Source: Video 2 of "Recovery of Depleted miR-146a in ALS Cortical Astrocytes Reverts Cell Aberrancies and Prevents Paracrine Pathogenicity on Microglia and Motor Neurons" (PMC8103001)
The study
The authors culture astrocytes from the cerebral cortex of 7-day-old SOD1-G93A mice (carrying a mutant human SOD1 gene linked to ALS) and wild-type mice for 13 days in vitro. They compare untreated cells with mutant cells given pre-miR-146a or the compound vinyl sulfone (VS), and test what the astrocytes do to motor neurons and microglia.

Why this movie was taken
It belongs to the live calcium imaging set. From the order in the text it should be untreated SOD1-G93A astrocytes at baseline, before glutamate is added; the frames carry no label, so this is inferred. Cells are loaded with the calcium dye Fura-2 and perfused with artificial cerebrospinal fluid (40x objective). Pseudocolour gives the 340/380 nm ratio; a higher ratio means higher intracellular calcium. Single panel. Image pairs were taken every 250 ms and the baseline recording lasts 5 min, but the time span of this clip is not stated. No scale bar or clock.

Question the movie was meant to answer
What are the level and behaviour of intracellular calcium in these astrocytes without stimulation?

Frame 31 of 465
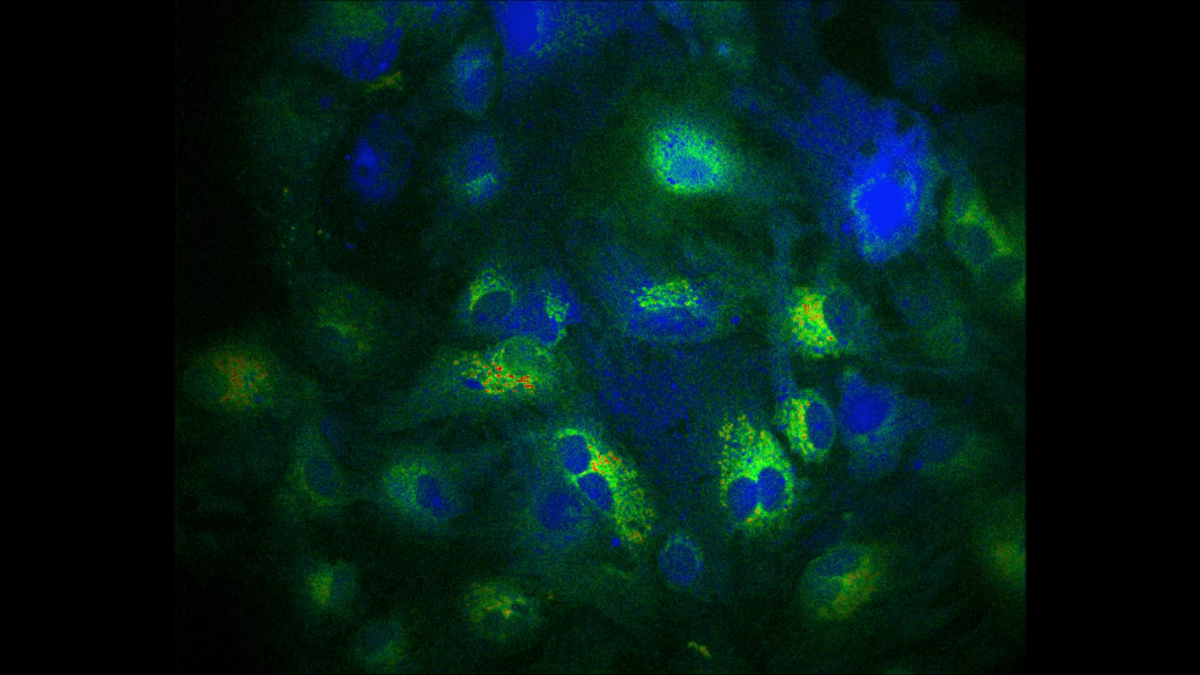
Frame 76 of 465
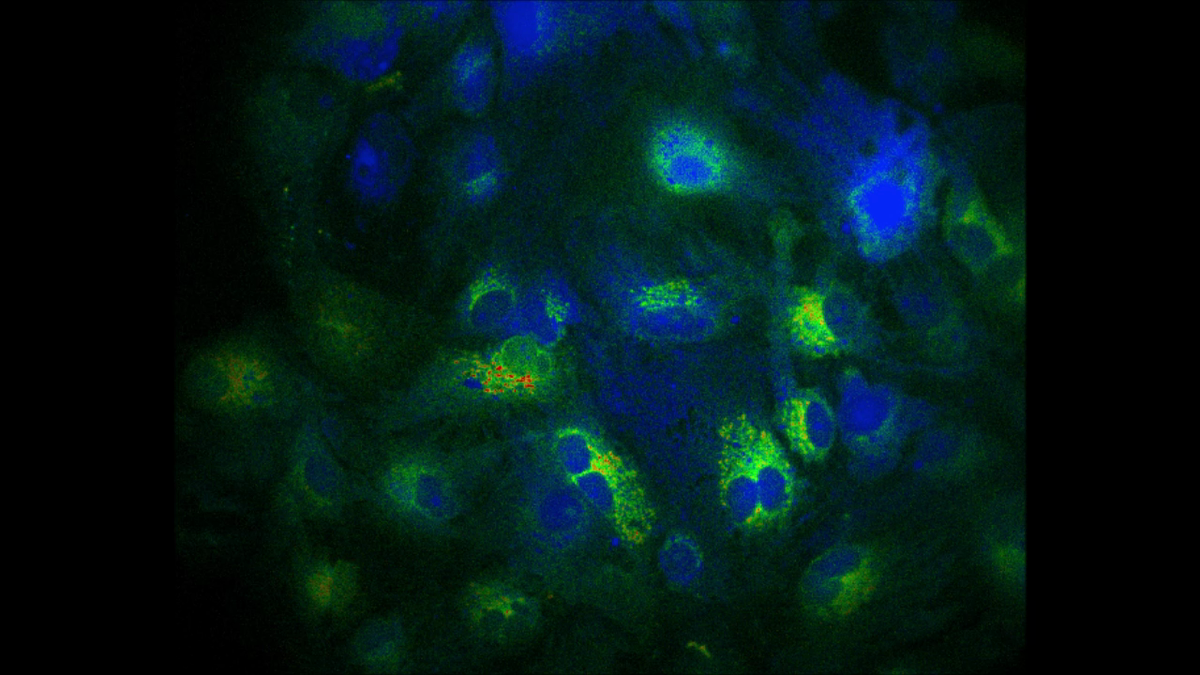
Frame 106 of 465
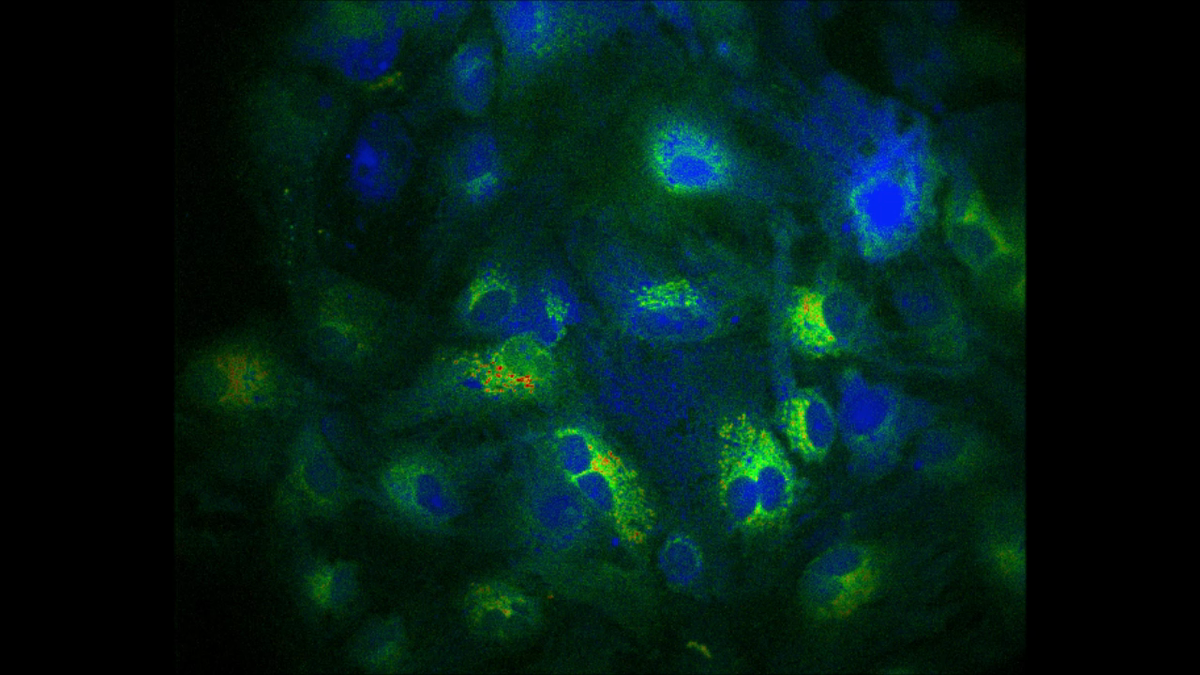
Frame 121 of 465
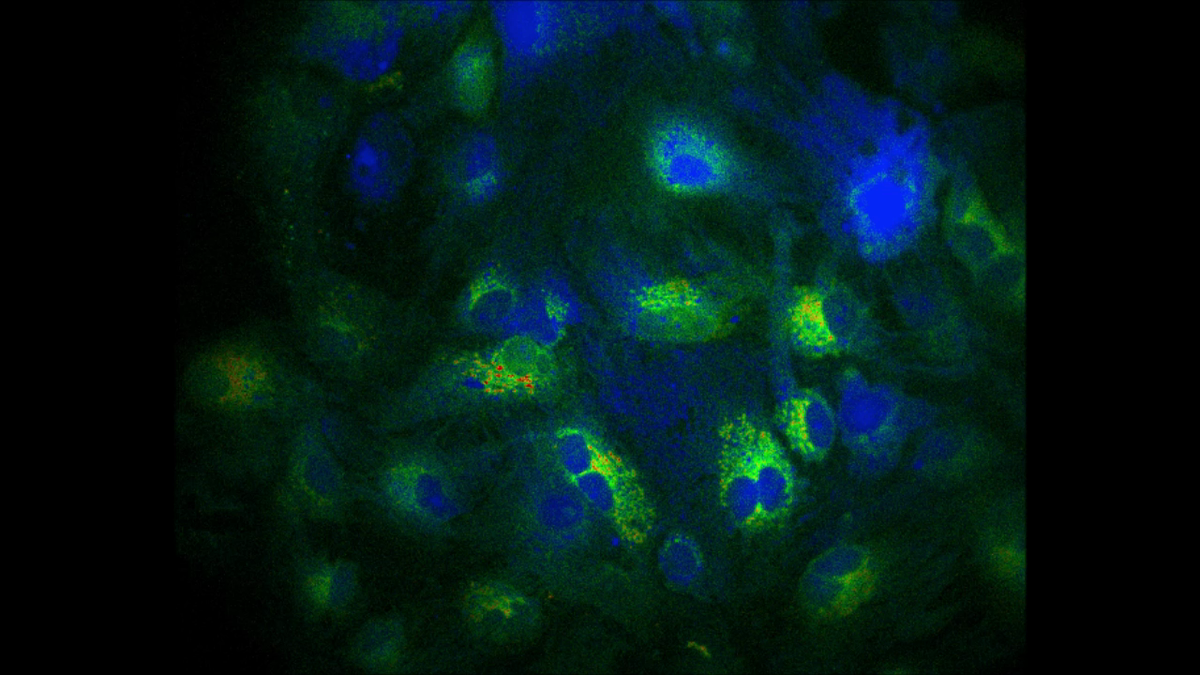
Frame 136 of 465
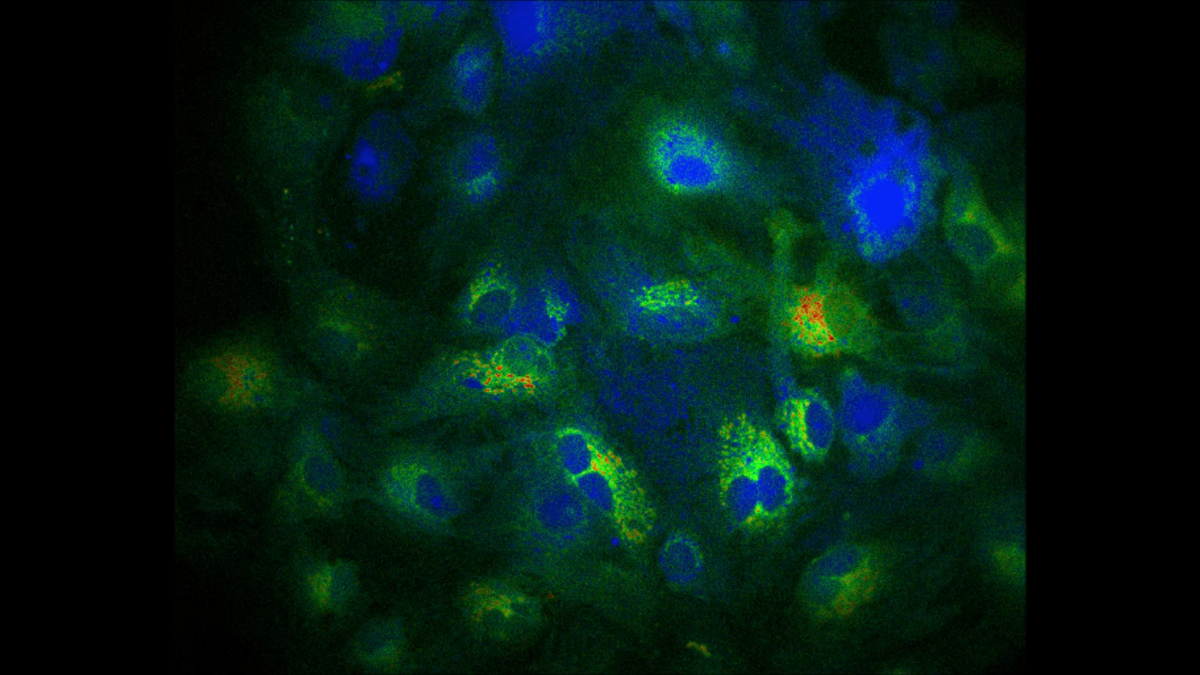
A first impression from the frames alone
One cell switches from a single long plateau to a train of brief, weaker transients whose intervals lengthen. Seen: the first rise is seen at frame 16, with a tail of about 165-195 frames and a small second rise at 151-166. After that come brief events at 241, 286, 346 and 421, each falling by the next image. The intervals are about 225, then 45, 60 and 75 frames. The nucleus rises strongly in the first two events, less at 286, barely at 346, and moderately at 421. Inference: the cell changes firing mode, from sustained release or entry to pulsatile release, and its refill time then gradually slows. Long store emptying, stronger IP3-receptor inhibition or faster clearance could each explain part of this. Only three short intervals exist, and sampling blurs peak height, so the lengthening is a lead rather than a result.

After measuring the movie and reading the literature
One astrocyte's long calcium rise, then brief pulses
In an unstimulated culture of ALS-model mouse astrocytes, one cell of those seen active held its calcium up for about 13 images (roughly two minutes if the clip spans the baseline) and then gave four brief pulses; the change of shape is real, but the apparent slowing of the pulses rests on three coarse intervals and is within chance.

No drug, calcium-free or full-rate data exist in these files, so the cause of what follows is untested; and the claim that the pulses slow down was tested and failed.

An astrocyte can raise its calcium as a long plateau or as brief spikes. The first reader saw one cell do both in turn, and the pixels agree for that one cell, 1 of 22 active components in the movie. The movie is a slide show of 31 images, each held for 15 file frames. If it covers the 5-minute baseline, each image is about 10 s; this is inferred.

The cell is at rest in image 1, jumps at image 2 and stays raised until about image 14, sinking slowly with a small hump. Brief events follow at images 17, 20, 24 and 29. Around the nucleus, 75% of the first rise remains one image after its peak, against 10% or less for the later ones, and its area is nearly eight times the largest later one. Quiet neighbours stay flat. The change of shape is real.

Three points narrow the reading. The later events are weaker around the nucleus, but in the thin process the second event is larger than the first. The nucleus lies on the blue floor of the colour scale between events, which hides small rises. And the intervals, 3, 4 and 5 images, are only three; the last event has a foot one image early, giving 3, 4, 4. Chance order gives an increasing run one time in six, a simple irregular process about one in ten, and spontaneous astrocyte spikes are reported at Poisson-like intervals.

The order repeats in none of three other baseline movies, which have few active cells. Video 5 has slow rises without a pulse train; one small edge component in Video 6 decays and then pulses. Video 6 shows the same field (correlation 0.94), by text order under glutamate. There the matching cell never returns to rest, yet carries brief peaks on its raised level. This hints that drive sets its state, and also leaves open that the plateau hides fast spikes.

The likeliest account is ordinary heterogeneity of IP3-dependent signalling. Plateau and oscillating responses are known in cultured cortical astrocytes, plateaus depend on store-operated entry in evoked astrocyte responses, and spontaneous events can last 200 s. Nothing ties this cell's behaviour to the mutation. The source paper reports baseline level and glutamate-evoked transients; Figure 4 plots no such sequence. I judge it a genuine but ordinary single-cell case.

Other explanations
These overlap with the best explanation and with each other, so figures do not sum to 1.
1. Progressive slowing of store refill or growing IP3R inhibition (the reader's reading): about 7%. For: 3, 4, 5 images. Against: n = 3, foot before the last event, last peak larger than the one before, known random intervals. Against my chance reading: a strictly regular period sampled at this step gave 0% increasing runs, so intervals do vary beyond sampling.
2. Plateau is fast spikes fused by coarse sampling: about 15%. For: ripple at image 4 and hump at 11-12; in Video 6 this cell has brief peaks on a raised level. Against: 13 consecutive samples above rest, mostly smooth decline. Needs full-rate data; untested.
3. First event triggered by the start of perfusion or UV light: about 15%. For: rest at image 1, rise at image 2; one other small component (338,586) has a weak rise at image 2 (.08). Against: no other component does.
4. Focus, drift, bleaching or display artefact as the whole cause: under 3%. Against: flat neighbours, small drift. Display floor does distort nuclear amplitudes.

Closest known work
Nearest: PMC2917103 (opened): unstimulated cultured astrocytes, random Poisson-like spike intervals, some bursting-like cells. Same: spontaneous irregular spikes in one cell type. What is left as new: the order plateau then spikes within 1 unstimulated cell, not seen in the passages read.
PMC12341962 (opened): shape changes within one time series in STIM1/2-knockout HEK293 cells under carbachol, IP3-feedback model. Differs: cell type, agonist, and broad spikes follow fast ones, the reverse order.
PMC5660282 (opened): ATP-evoked astrocyte events classed single-peak, multi-peak, plateau, long-lasting; store-operated block removes plateaus. Differs: evoked, slices.
PMC10886878 (opened): cultured cortical astrocytes, peak-plateau or oscillating mGluR5 responses. Differs: agonist; different cells, not sequence in one.
PMC3893197 (opened): spontaneous striatal calcium events up to about 200 s, mGluR5-IP3 dependent. Differs: slice.
PMC6829245 (opened): SOD1-G93A spinal astrocytes, more store-operated entry, SERCA2 down about 40%; but lower resting calcium, opposite to the source paper. No such sequence in passages read.
PMC9364045 (opened): Ast1 line, spontaneous FWHM 9 s at 0.033 Hz, compatible with the brief events if an image is 10 s.

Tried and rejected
Drift, brightness saturation and repeated frames were checked; 15-fold repeated frames set the true sampling but do not make the events. Image-wide fluctuation was removed by tile median and the pattern stayed. My first sampling of Video 6 counted encoder refreshes as images and made false doublets; redone with 15-frame steps. Interval trend rejected as unsupported. Not done: colour-bar calibration to a true ratio, full-rate traces, drug tests (not in the files).

